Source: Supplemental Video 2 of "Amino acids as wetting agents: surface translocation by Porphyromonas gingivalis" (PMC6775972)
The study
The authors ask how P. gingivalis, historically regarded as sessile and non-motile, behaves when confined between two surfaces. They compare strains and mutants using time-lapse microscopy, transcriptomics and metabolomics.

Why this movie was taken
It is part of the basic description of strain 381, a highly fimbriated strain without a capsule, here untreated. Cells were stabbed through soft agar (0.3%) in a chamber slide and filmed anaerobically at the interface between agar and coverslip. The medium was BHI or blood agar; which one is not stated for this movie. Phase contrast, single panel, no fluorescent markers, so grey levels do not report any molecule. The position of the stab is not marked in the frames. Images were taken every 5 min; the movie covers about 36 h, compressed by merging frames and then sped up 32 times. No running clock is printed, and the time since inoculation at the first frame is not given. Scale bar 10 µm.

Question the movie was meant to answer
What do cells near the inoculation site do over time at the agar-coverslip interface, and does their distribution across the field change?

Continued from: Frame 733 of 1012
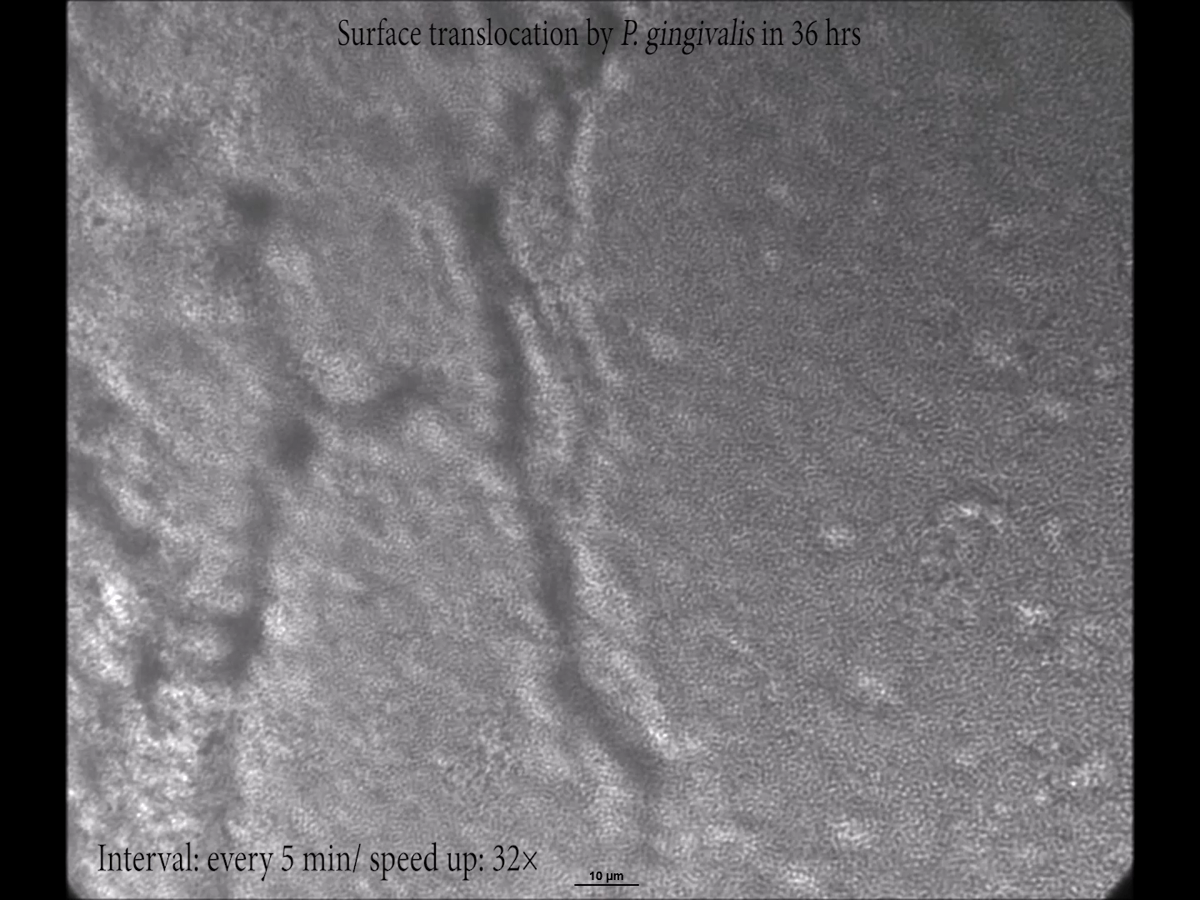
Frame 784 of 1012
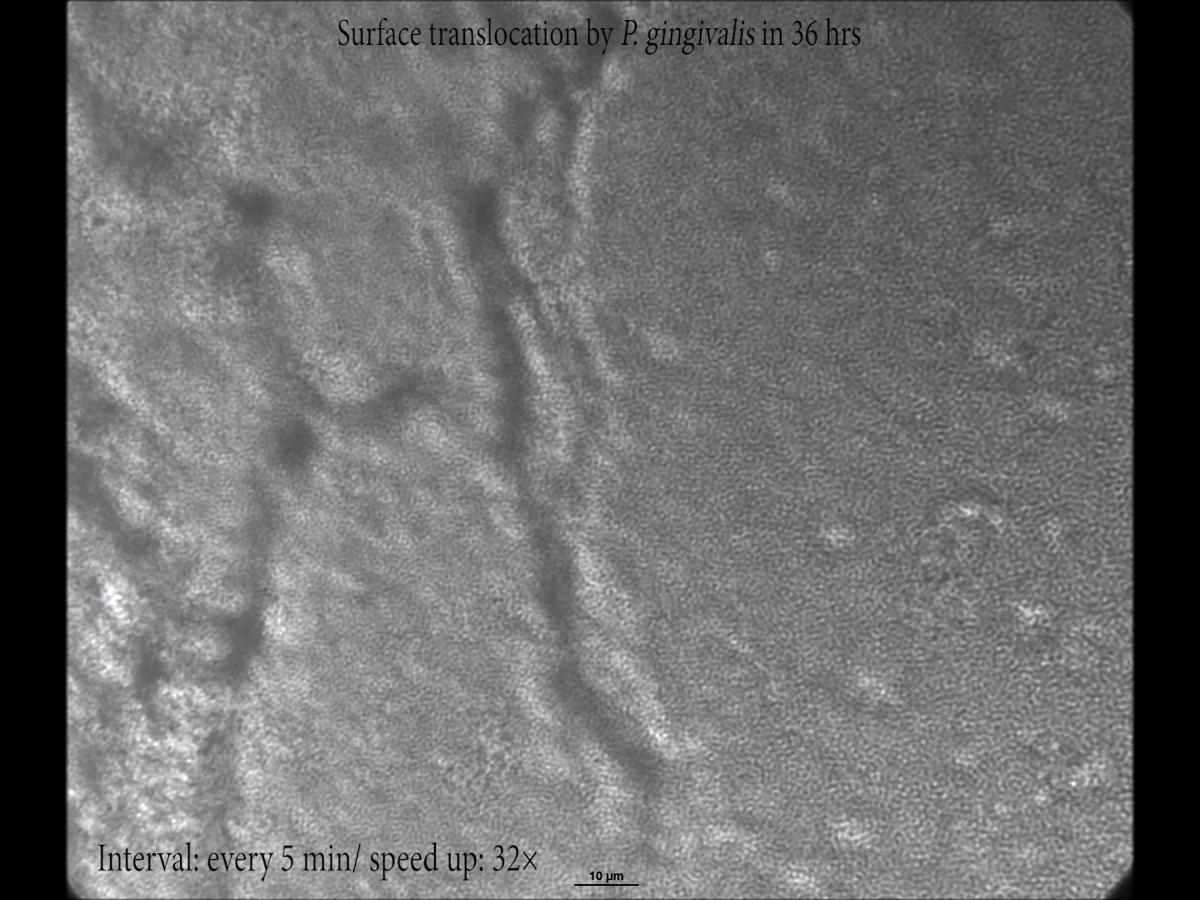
The bacterial sheet shows no change over this interval: the crease, its side branch, the old furrow's dark patches and the clumps in the outer sheet all keep their places, and even the fine mesh of packed cells matches. Live cells that had simply jammed under the agar should still show some local rearrangement or division, so this is almost certainly one held image. It is not evidence that pressure has been relieved or that growth has stopped as nutrients run down.

The cause of the sheet's movement therefore stays open. If growth behind the crease is still driving it, the next real step should carry crease and outer clumps farther from the source, perhaps with more folding. If crowding or nutrient shortage is slowing division, the steps should shrink. Fluid creep could continue without new folds, although the folding seen so far suggests that compression is at least part of the process.

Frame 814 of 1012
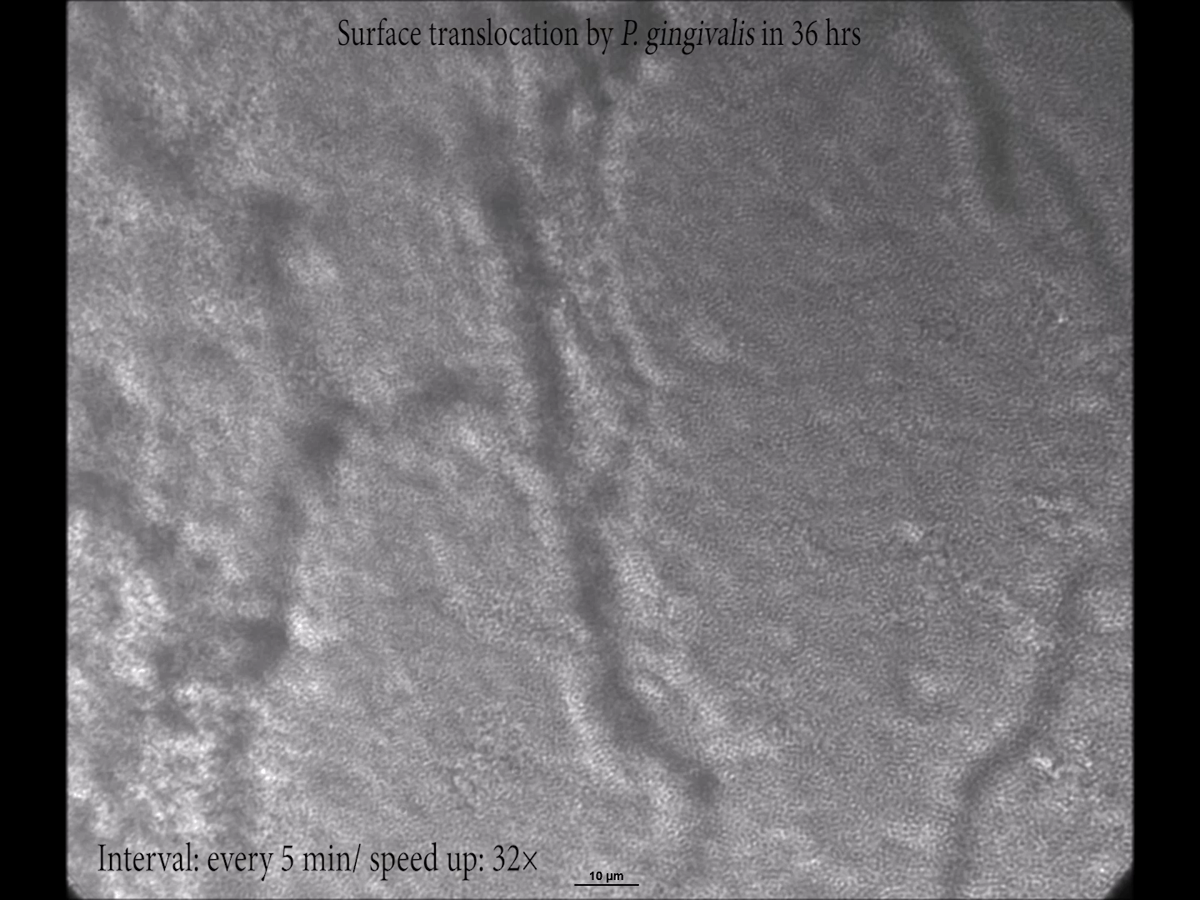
The bacterial sheet is now creasing in its outer part while still moving outward. In one step, followed by a held image, a dark furrow about 50 µm long and one or two slanting bands appear near the far limit of the field, where packed cells had been smooth. Because matched clumps are moving outward, these creases were not carried in from the far side; they probably formed here as the crowded layers met resistance ahead. Their opposing slants suggest parts of a bowed fold bulging away from the source.

Movement increases with distance: about 4 µm for the old furrow's patches, 5–9 µm along the main crease and probably 7–12 µm for the outer clumps. The source-side step has shrunk again, after 6–7 and then 4–5 µm, while the crease and outer sheet have not slowed. The sheet may therefore be adding area throughout the layer while the crowded source side loses drive, perhaps as nutrients run short there. However, spreading apart could also thin or split a fimbria-bound sheet, so the new furrows may be tears, and migration or fluid creep may still contribute.

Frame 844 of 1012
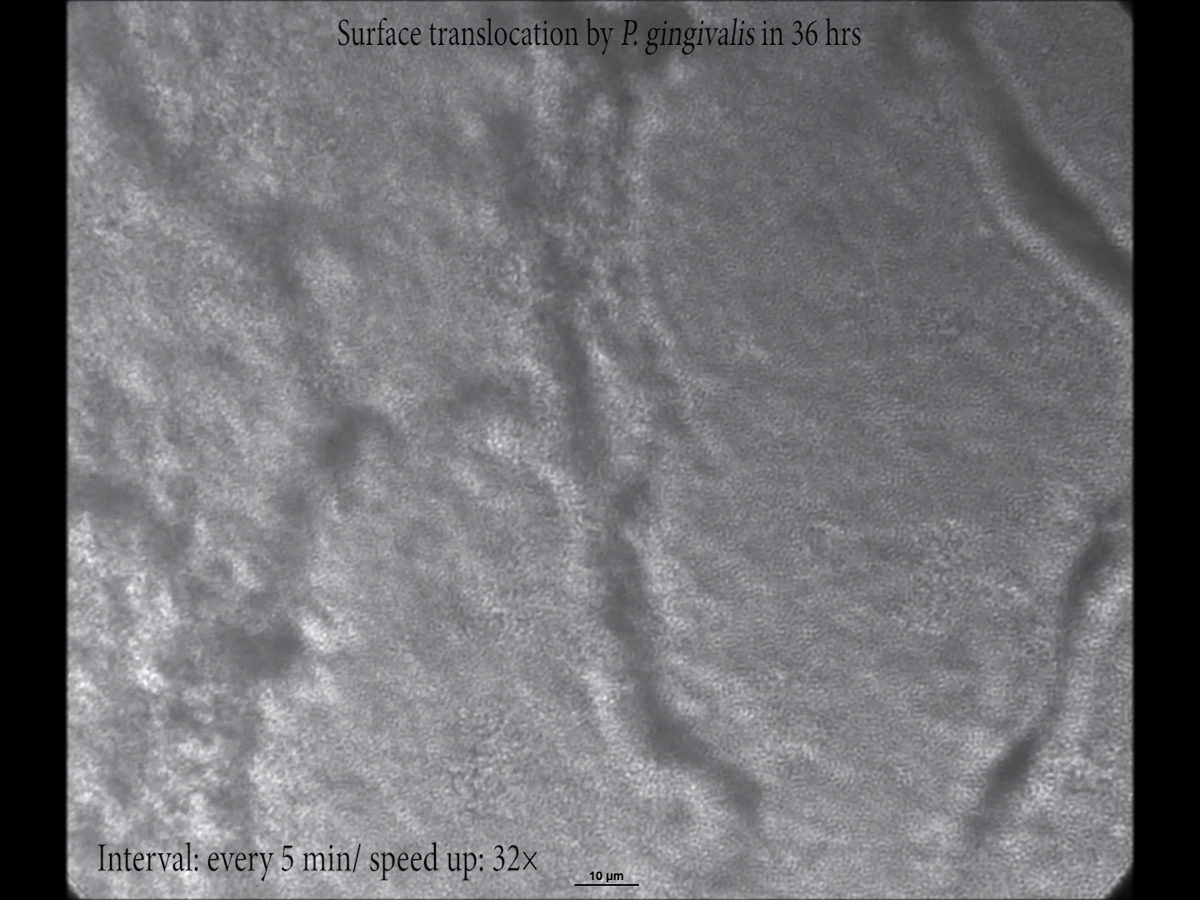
The bacterial sheet is now folding hard in its outer part while its inner part slows. In one step, the two bands near the upper far limit have given way to a single broad furrow about 6–8 µm wide with bright flanks. The lower outer furrow has sharpened and extended toward it, and a bright rim curving along the far edge suggests that both belong to one bowed fold, as guessed earlier.

The old furrow's patches moved only about 2 µm, most of the main crease about 4–6 µm and the packed cells just beyond it about 5–6 µm, so movement still increases with distance that far. The lower outer furrow moved only about 0–4 µm, so the ground leading up to it has shortened. This favours buckling, with crowded, possibly still growing layers pressing against resistance, over simple stretching there. However, the upper furrow's smooth interior could be a gap as well as a deep, out-of-focus fold, so local tearing remains possible.

The main crease has also become kinked and broken, its upper part fading into strands, probably as neighbouring segments are pushed unequally.

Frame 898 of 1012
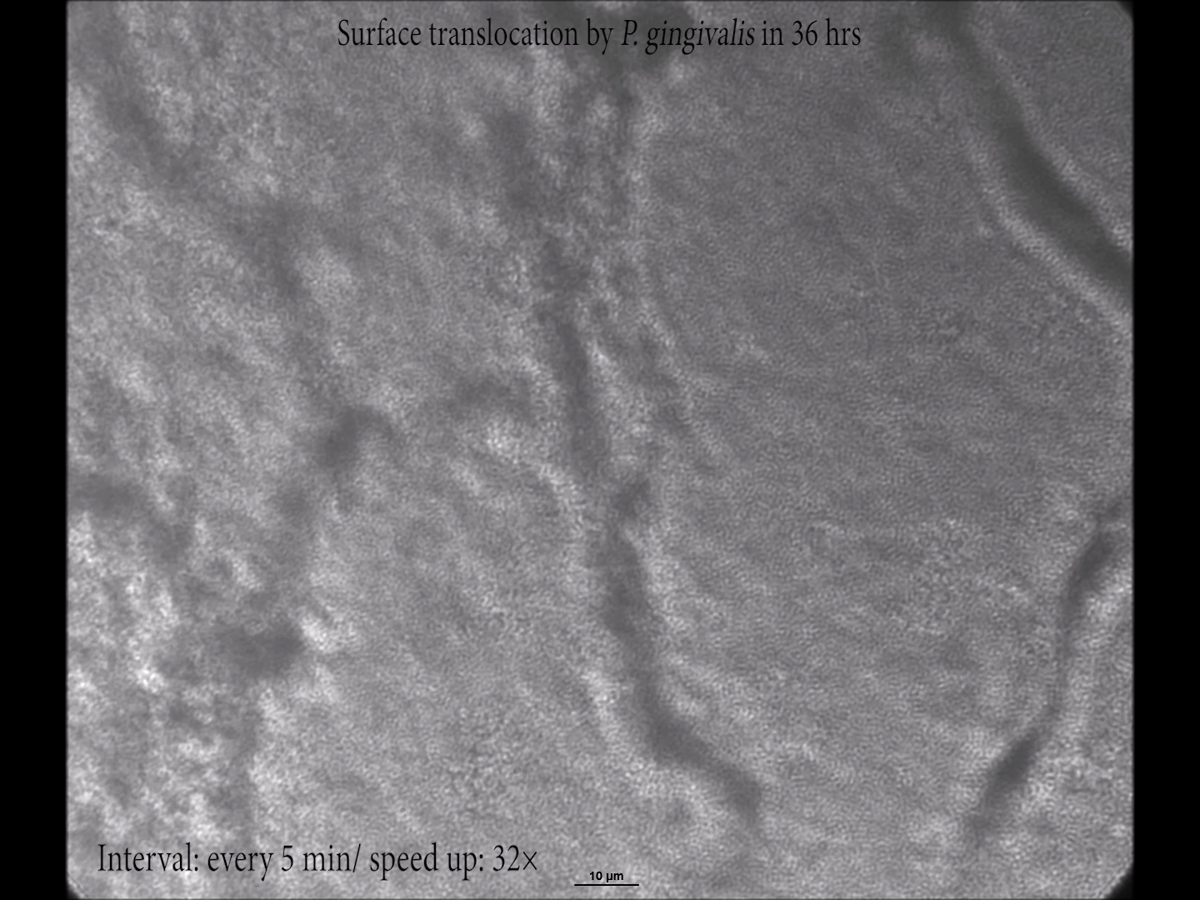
The bacterial sheet shows no change over this interval: the kinked main crease, the broad outer furrow, the lower outer furrow and the old furrow's dark patches all keep their places, and the fine grain of the packed cells beside the main crease matches too. A live layer under compression should show at least some local rearrangement, so this is almost certainly one held image. It doesn't show that the folds have locked in place or that the cells have stopped growing.

Whether the broad outer furrow is a deep fold or a tear therefore remains open. If growth or arrivals are still pressing the layers against resistance, the next real step should bring the main crease closer to the outer furrows and perhaps narrow the broad one. If the sheet has split there, its flanks should draw apart, and cells may move into the gap.

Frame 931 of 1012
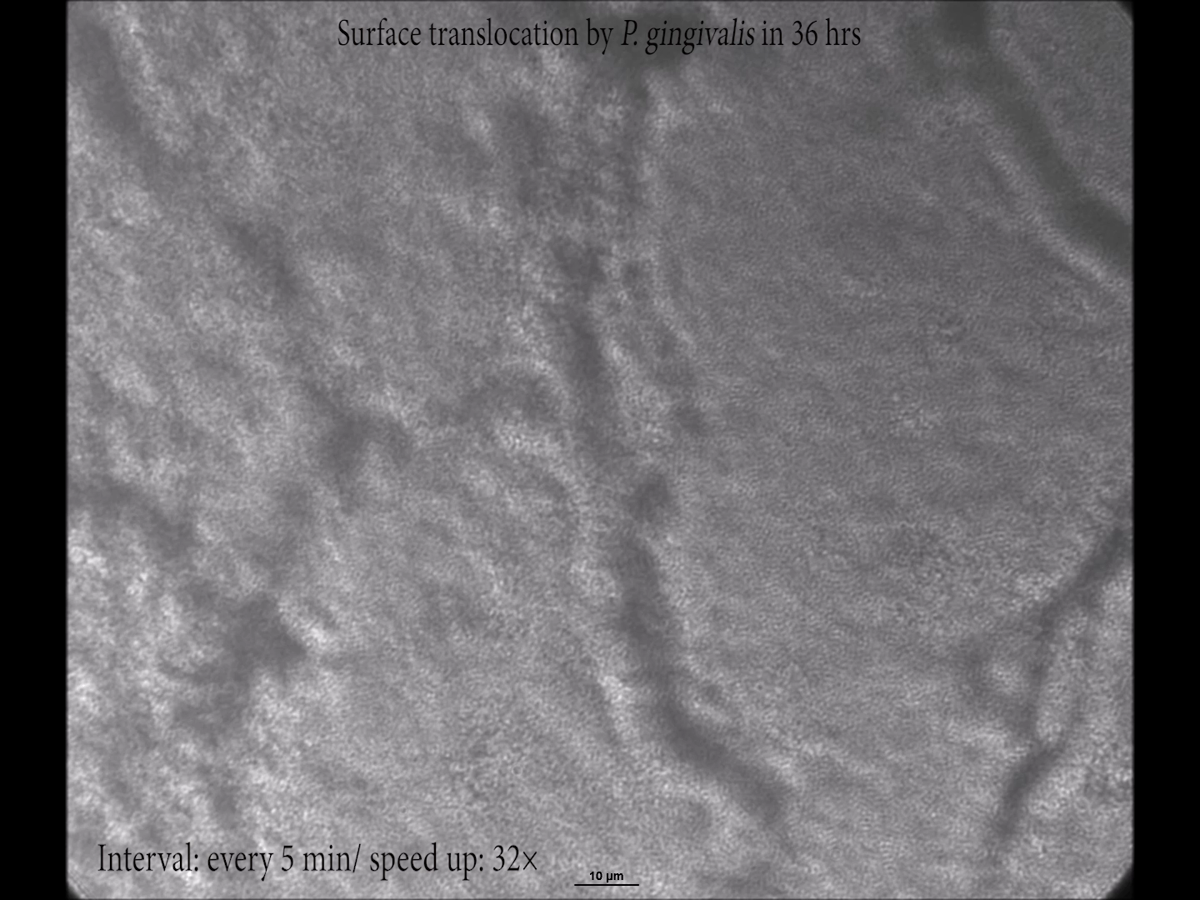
The bacterial sheet is slowing from the source side outward, and the lower outer fold is reorganizing most. In one step, followed by a held image, the old furrow's dark patches move no more than about 0.5 µm, the main crease 2–3.5 µm and the broad outer furrow about 3–4 µm. The sheet between them is therefore still lengthening even though the push from the source side has nearly stopped, so cells farther out are probably adding area or being spread thinner.

The lower outer furrow has split around a lens of cells. One arm lies about 4 µm back toward the source and the other about 3–4 µm farther out, while the unsplit lower end advances about 3 µm along with the crease. The fold has thus branched rather than retreated, so its nearer arm does not show that all the ground in front has shortened. A small curved band has also appeared on its source side. Secondary buckling of crowded, perhaps fimbria-bound layers would explain this best, although tearing around an island of cells could look similar.

The broad outer furrow has become fainter, without clearly narrowing or gaping. That gives no support for a widening tear, but doesn't prove a fold, as focus may have changed.

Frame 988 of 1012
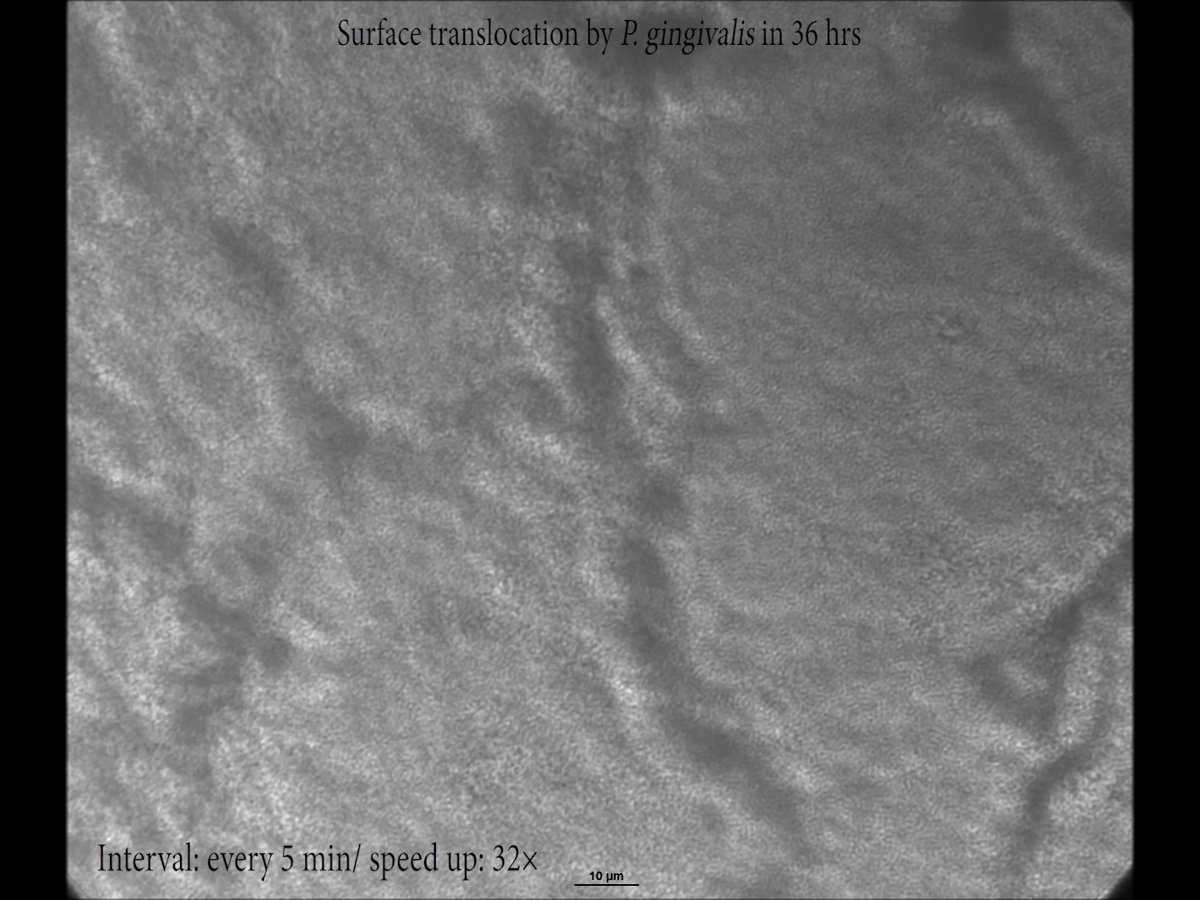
The inner part of the bacterial sheet has stopped creeping outward and eased slightly back, while its outer folds still advance and crumple. In one step, followed by a held image, patches of the old furrow lie about 1–3 µm back toward the source, and the large dark patch nearer the source has broken into smaller pieces. Most of the main crease moves only about 1–2 µm, although its lower end extends roughly 5 µm. The lower outer furrow advances about 2–4 µm along its length and the broad outer furrow about 3–4 µm.

Movement therefore still grows with distance from the source, so the outer sheet is probably gaining area, or thinning, without any push from the inner part. The lens of cells within the lower furrow is now more distinctly enclosed, and the small band on its source side has darkened, supporting the secondary buckling suggested before. The broad outer furrow is fainter and more diffuse, so fold or tear stays unresolved.

The inner steps have dwindled from 6–7 µm to nothing over several images, a real slowing that resistance or nutrient limitation in the oldest, most crowded cells could explain, but division itself isn't visible. Steady fluid creep alone would explain these opposing local movements poorly.

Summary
*P. gingivalis* 381 first spread between agar and coverslip as loose cells and chains, then filled in and became a crowded sheet that moved and folded. The movie is 18 held stills. Times are approximate and assume the 36 h is spread evenly, about 2 h per still; if each still is every 20th five-minute image, they shrink by about a sixth.

At 0 h, rods and bent chains lay mostly within 30 µm of one margin. By the next still, cell-like bodies had risen about sevenfold, too fast for division alone. The loose edge advanced about 20–35 µm per still and by 6–8 h was near 115 µm, with separate scouts beyond it and a crowded zone reaching about 70 µm. Division, arrivals or both then filled the sparse belt, and cells covered the whole field by about 16 h.

From about 18 h, clumps in the sheet moved outward by unequal amounts. Furrows appeared near the source, then mid-sheet (22 h) and in the outer part (28–29 h). The source side slowed steadily, from 6–7 µm per step at about 24 h to none by 34–35 h, while the outer folds still advanced 2–4 µm and kept changing. Growth pressure under confinement, with fimbriae perhaps binding neighbours, is the likeliest cause of the folding, but neither division nor fimbriae were visible.

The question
The movie answers the distribution question clearly and the question of cell behaviour only partly. Cells near the source did not stay put as a population: a one-sided distribution (frame 1) became a graded one with scouts ahead (frames 172 and 226), then nearly complete cover (frame 397) and full cover (frame 451), and finally a folded layer (frames 508–988). The source side stayed packed throughout, so spread was accompanied by added cells.

The early rise in numbers and the separate cells ahead of a sparse belt argue against pushing by division alone. No individual cell could be tracked between stills, so this movie does not separate active migration from intermittent fluid carriage. Companion movies from the study lean toward activity: chains at a similar edge bend and shift within seconds, beads stay fixed, and an antibiotic-treated population is still and ends in a sharp edge without scouts. Those recordings last seconds to about 90 s, in other fields, so they do not exclude slow fluid creep here. The untreated single strain also can't show which genes are needed.

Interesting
1. Scouts and short chains led the packed zone by tens of micrometres (frames 172–226). This could mean a dispersing subpopulation. I am confident of the pattern, not of the mechanism. Tracking cells every few seconds at this advancing edge, with beads mixed into the same field and growth-arrested cells alongside, would separate motility, flow and growth.

2. The full sheet formed roughly parallel furrows, and ground between some of them shortened (frames 676 and 844). This suggests buckling under growth pressure, perhaps in a fimbria-bound layer; in confined *Pseudomonas aeruginosa* biofilms, growth and surface adhesion control such buckling (PMC9208754). I am moderately confident, since tearing or agar deformation remains possible. Confocal stacks of labelled cells, different agar stiffnesses, and *fimA* and *mfa1* mutants would test it.

3. The sheet slowed from the source side outward (frames 676–988), while movement kept increasing with distance over much of it. Nutrient limitation or resistance may first halt the oldest, most crowded cells while outer ones still add area. I am confident of the slowing per step, but have low confidence in its cause. Timestamped raw images, a growth reporter and fresh medium supplied late would show whether growth limits the movement.

